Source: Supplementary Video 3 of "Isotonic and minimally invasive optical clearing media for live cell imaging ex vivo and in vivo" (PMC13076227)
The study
The authors develop SeeDB-Live, an isotonic saline or culture medium containing bovine serum albumin, which raises the refractive index of the fluid outside cells. They test its effect on light scattering and on the health of live cells, organoids, brain slices and mouse brain.

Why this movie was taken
It is the transmitted-light test on acute brain slices. A live 300-µm slice containing cerebral cortex, from a postnatal day 5 ICR mouse, lies on a target of printed parallel lines in a silicone chamber, held by a slice anchor. It recovered for 1 h in oxygenated artificial cerebrospinal fluid (ACSF), then received SeeDB-Live/ACSF (refractive index 1.363, 320 mOsm/kg). There is no fluorescent marker; this is a single bright-field view from an upright microscope with a USB camera. The printed label gives the medium (ACSF or SeeDB-Live) and the clock gives seconds, from -386 s to 3709 s; zero is presumably the switch of medium. No scale bar is visible in the frames supplied.

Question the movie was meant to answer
Does the slice's appearance in transmitted light change after the medium is switched, and if so, where and over what time?

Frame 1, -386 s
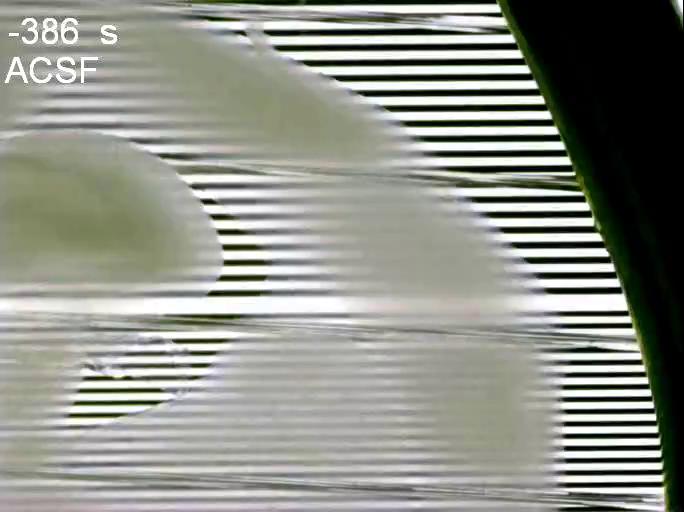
This is a living slab of newborn mouse forebrain, in which neurons, glia and their fine processes are packed around narrow, fluid-filled extracellular spaces. Cytoplasm and membranes bend light more than ACSF does, so light crossing 300 µm of tissue is deflected at countless cell borders. At postnatal day 5 the forebrain has very little myelin, so scattering here should come mainly from cell bodies, neurites and organelles rather than from sheaths.

The slice is still in ACSF and strongly scattering: the target lines are crisp in the open bath but lost or smeared beneath tissue. The curved outer band, probably cortex with its pial side facing the bath, hides the lines almost completely over much of its width. Its inner zone, toward the gap, lets blurred lines through, suggesting regional differences in cell packing, fibre content or thickness. A rounded deeper structure, perhaps hippocampus or another subcortical region, is most opaque at its core; the clear gap beside it may be ventricular space or a separation from slicing.

The experiment will raise the extracellular index with albumin at near-normal osmolarity. If albumin penetrates between the cells, the index mismatch should shrink and the lines should emerge, without requiring the cells to shrink. Transmitted light alone cannot establish cell health.

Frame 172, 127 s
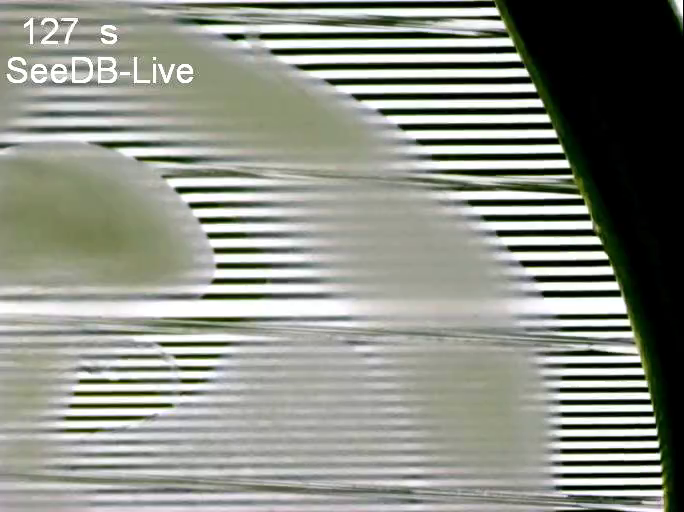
The slice is only beginning to respond. In ACSF, its opacity held steady up to the switch, so the tissue was not clearing or deteriorating visibly on its own. At 37 s the target lines in the open bath ripple as albumin-rich and albumin-poor fluid mix; by 127 s they are straight, suggesting that the bath is nearly uniform.

The first gain is at the cortex's inner border, where lines beside the gap have become darker and sharper. Albumin has probably begun entering extracellular spaces there, helped by thin, loosely packed tissue. The dense cortical band and the core of the deeper structure still hide the lines, as expected if a large protein must diffuse through narrow, winding spaces.

The deeper structure's rounded upper edge has also drawn back, widening the gap more than the slight overall drift explains. Flow or buoyancy in the denser medium could have shifted it; tissue shrinkage cannot be excluded. Some newly visible lines there are therefore uncovered rather than cleared.

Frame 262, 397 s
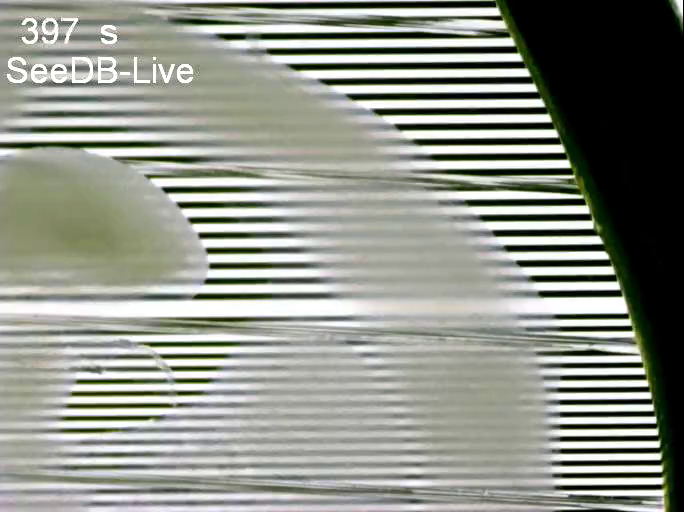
The cortex is now clearing gradually through its thickness, probably because albumin is diffusing between its cells and narrowing the index mismatch at their surfaces. Over these minutes the target lines under the inner cortex darken strongly, and the nearly blank zone of the band shrinks from both borders, mostly from the inner side but also from the pia. By 397 s weak lines cross much of it, and only its middle and outer parts remain almost blank. This need not mean that albumin enters sideways from the two borders: the margins scatter less to begin with, and the loss of scattering proceeds at a similar pace in the middle of the band and nearer the pia, which suggests entry mainly through the cut surfaces. In cortical slices, a diffusion coefficient measured for ovalbumin, a somewhat smaller protein, is 1.6 × 10⁻⁷ cm²/s (PMC5578736, citing earlier slice work), which implies roughly 12 minutes to spread 150 µm, so partial clearing fits.

The deeper structure lags: its lower margin clears, but its core still hides the lines, perhaps because it is thicker or more densely packed. Its edge keeps creeping back, more than the cortex's pial edge moves. This slow retreat makes a brief push by flow less likely, leaving settling, gradual drift or modest shrinkage. Lines in that widened gap are uncovered, not cleared.

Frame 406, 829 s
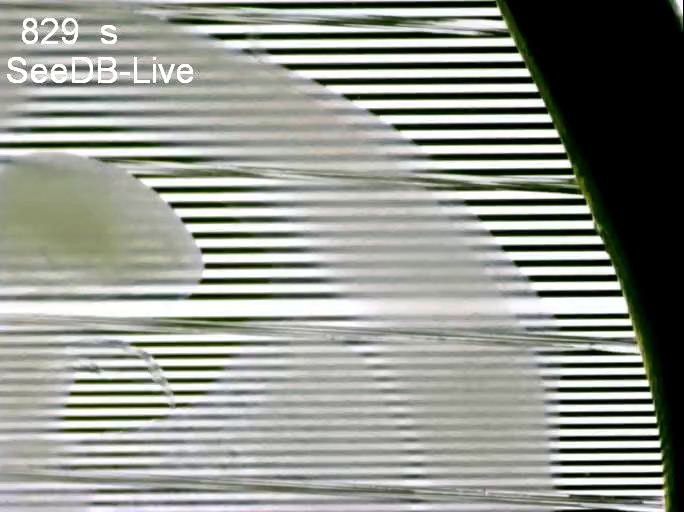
The cortex keeps clearing steadily, with no sudden step. Faint target lines now cross almost its whole width to the pia, including the outer band that was nearly blank at 397 s. This fits albumin filling the extracellular spaces through more of the slice's depth. Cell swelling can also make brain slices more transparent, but this medium's osmolarity argues against it, and the pial outline barely moves. The lines stay blurred, probably because albumin is still equilibrating and organelles inside the cells, which it should not reach, still scatter.

The deeper structure is now clearly responding too. Its pale margin broadens, its opaque core contracts and fades, and lines emerge through its lower part. This edge-to-core order suggests either entry from the exposed sides as well as the cut face, or simply a longer, denser path at the core. Its edge retreats only slightly more, leaving drift, settling or mild shrinkage unresolved, but the lines emerging inside it show real clearing.

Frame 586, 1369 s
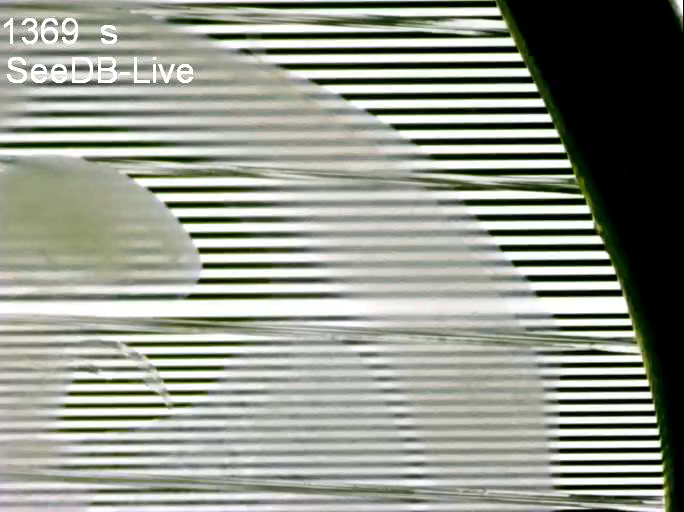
The slice is still clearing, and how much depends on where. At the cortex's inner border the lines gain only about 5%, because that loosely scattering tissue had nearly finished. In the dense cortical band they darken substantially: line contrast rises by about a third to two thirds over these nine minutes, most in its thickest-looking middle stretch. Albumin is therefore probably still entering the deep extracellular spaces there. The rate of scattering loss is nevertheless falling, as expected when the gradient driving albumin inward flattens. Lines under the band remain greyer and softer than in the bath, probably from incomplete entry at depth together with scattering from structures inside the cells.

The deeper structure keeps pace with the dense cortex rather than trailing it now. Lines in its lower and outer parts gain contrast by roughly a quarter to two thirds, and its opaque core pales a little more, though the upper core still hides the target.

Its upper edge withdraws slightly again while the pial border stays almost fixed. This favours a local shift or mild local shrinkage over whole-slice shrinkage or swelling.

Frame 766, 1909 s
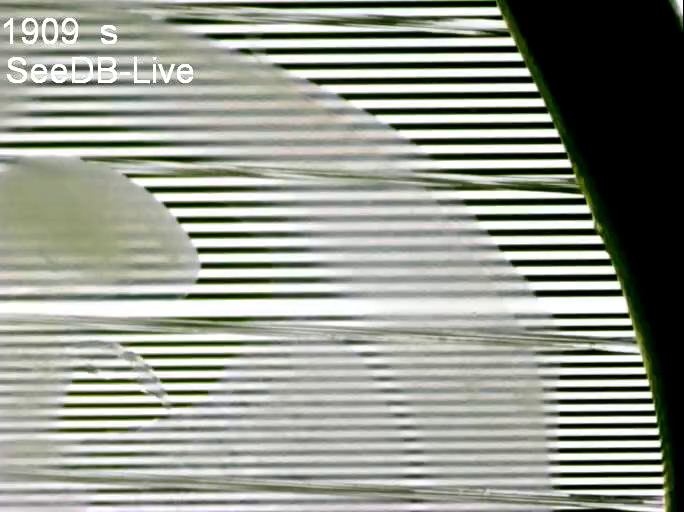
The cortex is approaching its optical plateau, but unevenly. Its inner border is essentially finished, while lines beneath the dense middle of the band still gain more than a fifth in contrast over these nine minutes, bringing that region to the clearest state yet. Each nine-minute step there is now smaller than the last, so most of the albumin that can readily enter the extracellular spaces is probably in place and the rest is reaching the hardest parts. The grey blur at the already steady inner border more likely comes from sources albumin cannot match, such as membranes, mitochondria and other organelles of intact cells.

The deeper structure is slowing too. The streaks in its lower part gain about a tenth in contrast, its core hardly pales further, and the upper core still hides the target. Its margin retreats barely at all, so the earlier shift or shrinkage has nearly stopped.

No region turns opaque again. In other slice work, injury with dendritic beading scatters light and lowers transmission (PMC3137632); no such reversal is visible here, though continued clearing could mask a mild one.

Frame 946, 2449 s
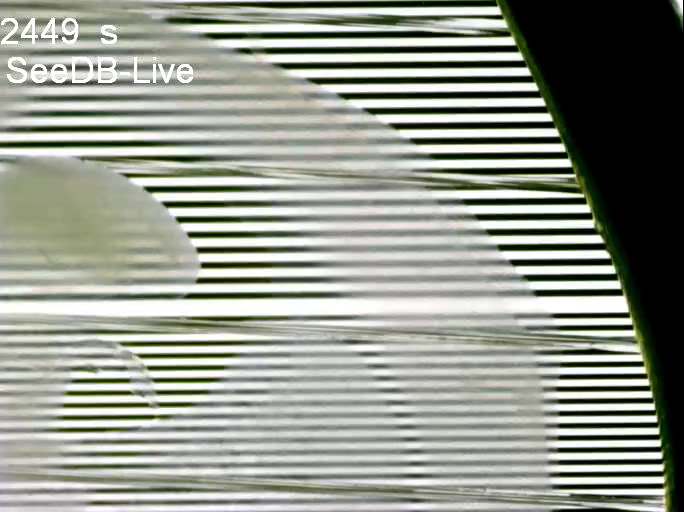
The slice is now close to optical steady state. The inner cortex, the outer strip of the band and the deeper structure hold almost the same line contrast over these nine minutes; only the densest middle of the cortical band still gains, by about a tenth. Albumin between the cells has probably almost equilibrated, with the densest tissue last. That the blur persists where clearing has stopped strengthens the case that much of it comes from index differences inside the cells and at their membranes. The deeper structure's lower streaks gain little, and its upper core still hides the target.

The pial border and the rounded margin hold their positions, so neither swelling nor further shrinkage is evident. The exception is a thin, translucent strand in the lower gap: after a slow creep, its lower part slips a short way from the cortical side in one quick step at about 2050 s, then creeps on. It is probably a loosely attached shred of tissue or membrane, perhaps ventricular lining or choroid plexus if the gap is ventricle, that gave way at a weak contact. Its movement says little about the health of the slice, and no part of the slice visibly re-opacifies.

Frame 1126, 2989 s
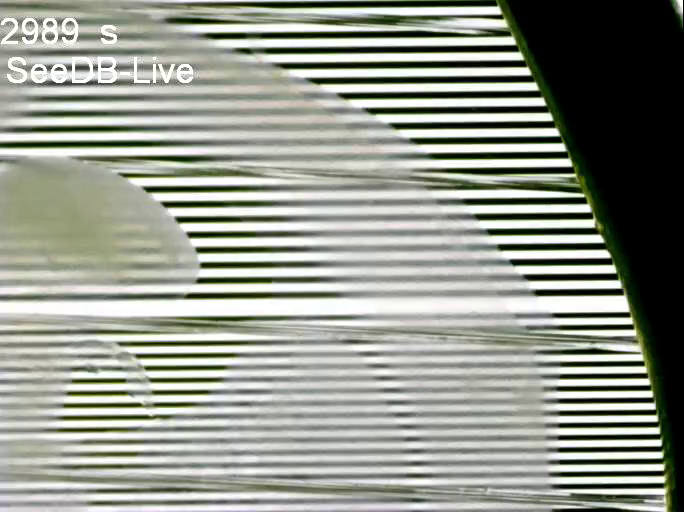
The slice is holding its optical plateau. Over these nine minutes the lines beneath the cortex keep essentially the same soft grey contrast from inner border to pia, and the pial outline stays put. About 50 minutes after the switch, the albumin between the cells is therefore probably near balance with the bath. A continuing slow fill from the lower face would have to be too small to see, which makes scattering from nuclei and organelles the likelier source of the remaining blur.

The deeper structure's core may be marginally paler, but its upper part still hides the target and its margin no longer retreats. The loose strand in the lower gap looks thinner and shifts slightly, probably by relaxing or turning in the fluid.

The lack of renewed opacity or outline change argues against large, progressive swelling or shrinkage. It does not show that the neurons remain healthy, which needs functional measurements.

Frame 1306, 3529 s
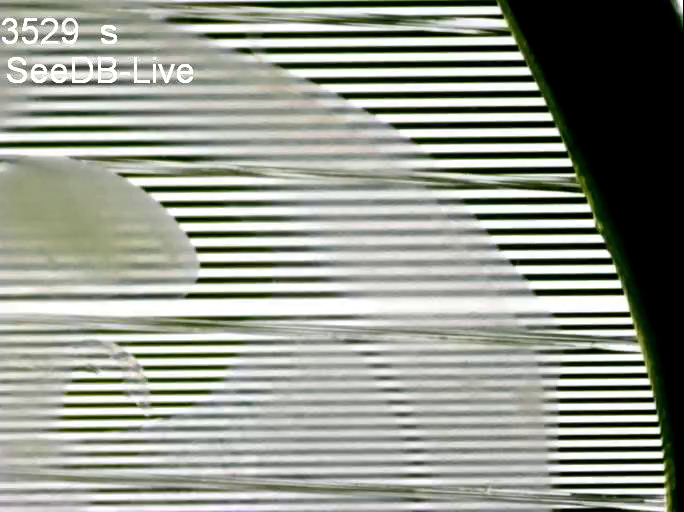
The slice did not visibly change over these nine minutes. Nearly an hour after the switch, the lines beneath the cortex keep the same soft grey contrast from inner border to pia, and both the pial outline and the deeper structure's margin stay put. The loose strand in the lower gap shifts slightly farther from the cortical side, probably just relaxing or moving in the fluid.

The deeper structure's upper core still hides the target with no clear further gain. If it were merely filling late, some clearing should continue, so its opacity now looks more like a lasting effect of a thicker path or stronger scattering inside and around its cells. A region that albumin cannot readily reach remains possible.

Large-scale swelling would probably move the borders or alter the transparency, and neither happens. The tissue is therefore optically and mechanically stable in this medium at this scale, though its neurons' activity remains untested here.

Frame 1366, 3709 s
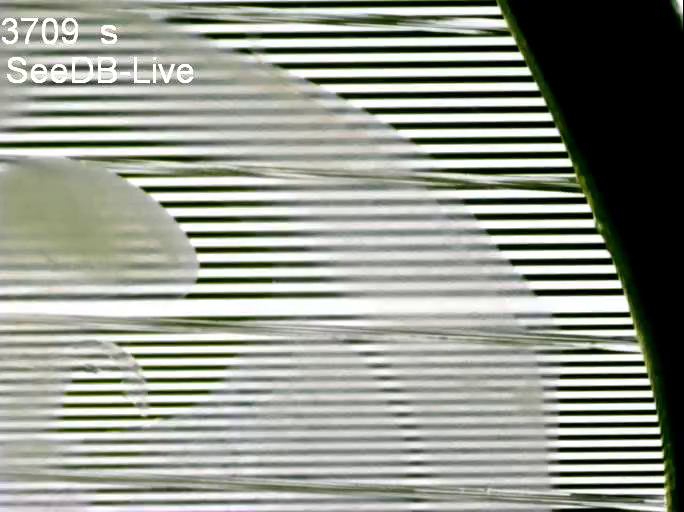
The slice did not visibly change over these last three minutes. The lines beneath the cortex keep the same soft grey contrast out to the pia, the tissue borders stay put, and the deeper structure's upper core still hides the target. Albumin between the cells has therefore probably stayed in balance with the bath.

Over the whole hour, the inner cortex made about four fifths of its gain in line contrast within the first quarter hour, but the dense cortical band made only about two fifths by then, about two thirds by 23 minutes and about 94% by 40 minutes. The lower part of the deeper structure started late, then levelled off no later than the dense band; its upper core became paler but never revealed the lines. That gradual, regional course fits slow entry of albumin into the extracellular spaces better than an immediate effect of the bath. The remaining blur probably comes mainly from membranes and organelles, whose index is usually put at 1.41–1.46 (PMC13104990), well above this medium's 1.363, and from structures inside cells whose surroundings albumin should not alter.

Without a parallel slice kept in ACSF or a return to ACSF, the movie cannot show whether the clearing is reversible, and it does not test neuronal function.

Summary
This living newborn forebrain slice scatters light mainly because its cells bend light more than the fluid between them does. In ACSF (-386 s) the cortical band and a rounded deeper structure largely hide the printed lines, and line contrast stays steady until the switch. Once albumin reaches the bath, lines sharpen first at the cortex's inner border (127 s), then appear faintly across much of the band (397 s) and almost to the pia (829 s). The inner border is then mostly done, but the dense middle of the band has made only about two fifths of its gain in line contrast; it reaches about two thirds by 1369 s, 85% by 1909 s and 94% by 2449 s. The deeper structure starts late, but its lower part levels off no later than the dense band, while its upper core pales and still hides the lines at 3709 s. This course fits albumin diffusing slowly through extracellular spaces and narrowing the index mismatch at cell surfaces, although the movie does not show albumin itself. The remaining blur probably comes mostly from membranes and organelles. Tissue borders shift inward early, then stay nearly fixed, with no visible return of opacity.

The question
Yes: the tissue becomes more transparent after the switch, most clearly in the cortex. The frames at -386 s and 397 s show the early change, 829 s and 1369 s the continued clearing of the dense band, and 2449 s the near-plateau that persists at 2989 s and 3709 s. Clearing begins within about two minutes at the inner cortex, is mostly finished there within a quarter hour, and is nearly complete in the dense band by about 40 minutes; the deeper structure clears only in part. In the same paper's olfactory bulb slice, the fluorescence seen 150 µm deep also rises over minutes, making about four fifths of its gain by 12–13 minutes, although that movie shifts in focus and reports neuronal activity as well. The movie answers where and when clearly for this one slice. It answers why only partly, because there is no slice kept in ACSF, no tracer for albumin and no return to ACSF. It does not test cell health.

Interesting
1. The deeper structure's upper core never reveals the lines, and its paling stops at about 23 minutes, before the dense cortex levels off. That makes very slow albumin filling less likely than a thicker path or stronger scattering by fibres and organelles, though a region albumin cannot reach remains possible. The difference is clear; its cause is uncertain. Fluorescent albumin, thickness measurements and cell staining in the same slice would separate these.

2. The deeper structure's edge retreats by more than one and a half line spacings, most of it before 829 s and starting within a minute of the switch; the pial edge moves inward less. An arc inside the lower tissue stays nearly in place meanwhile, which argues against drift of the whole slice. Settling of the deeper piece, mild local water loss or clearing of a thin rim are possible. Confidence in shrinkage is low. Surface beads, volume imaging and an iso-osmolar control without albumin would test it.

3. A narrow arc inside the lower tissue, between the inner zone and the outer cortical band, shows darker lines, offset from their neighbours. It is already faintly visible in ACSF, plainer from 127 s, and clears along with its surroundings rather than appearing or opening after the switch. It could be a fibre tract such as the external capsule, a layer border or a pre-existing slicing cleft. Confidence in its identity is low. Nuclear and axonal staining after imaging would identify it.

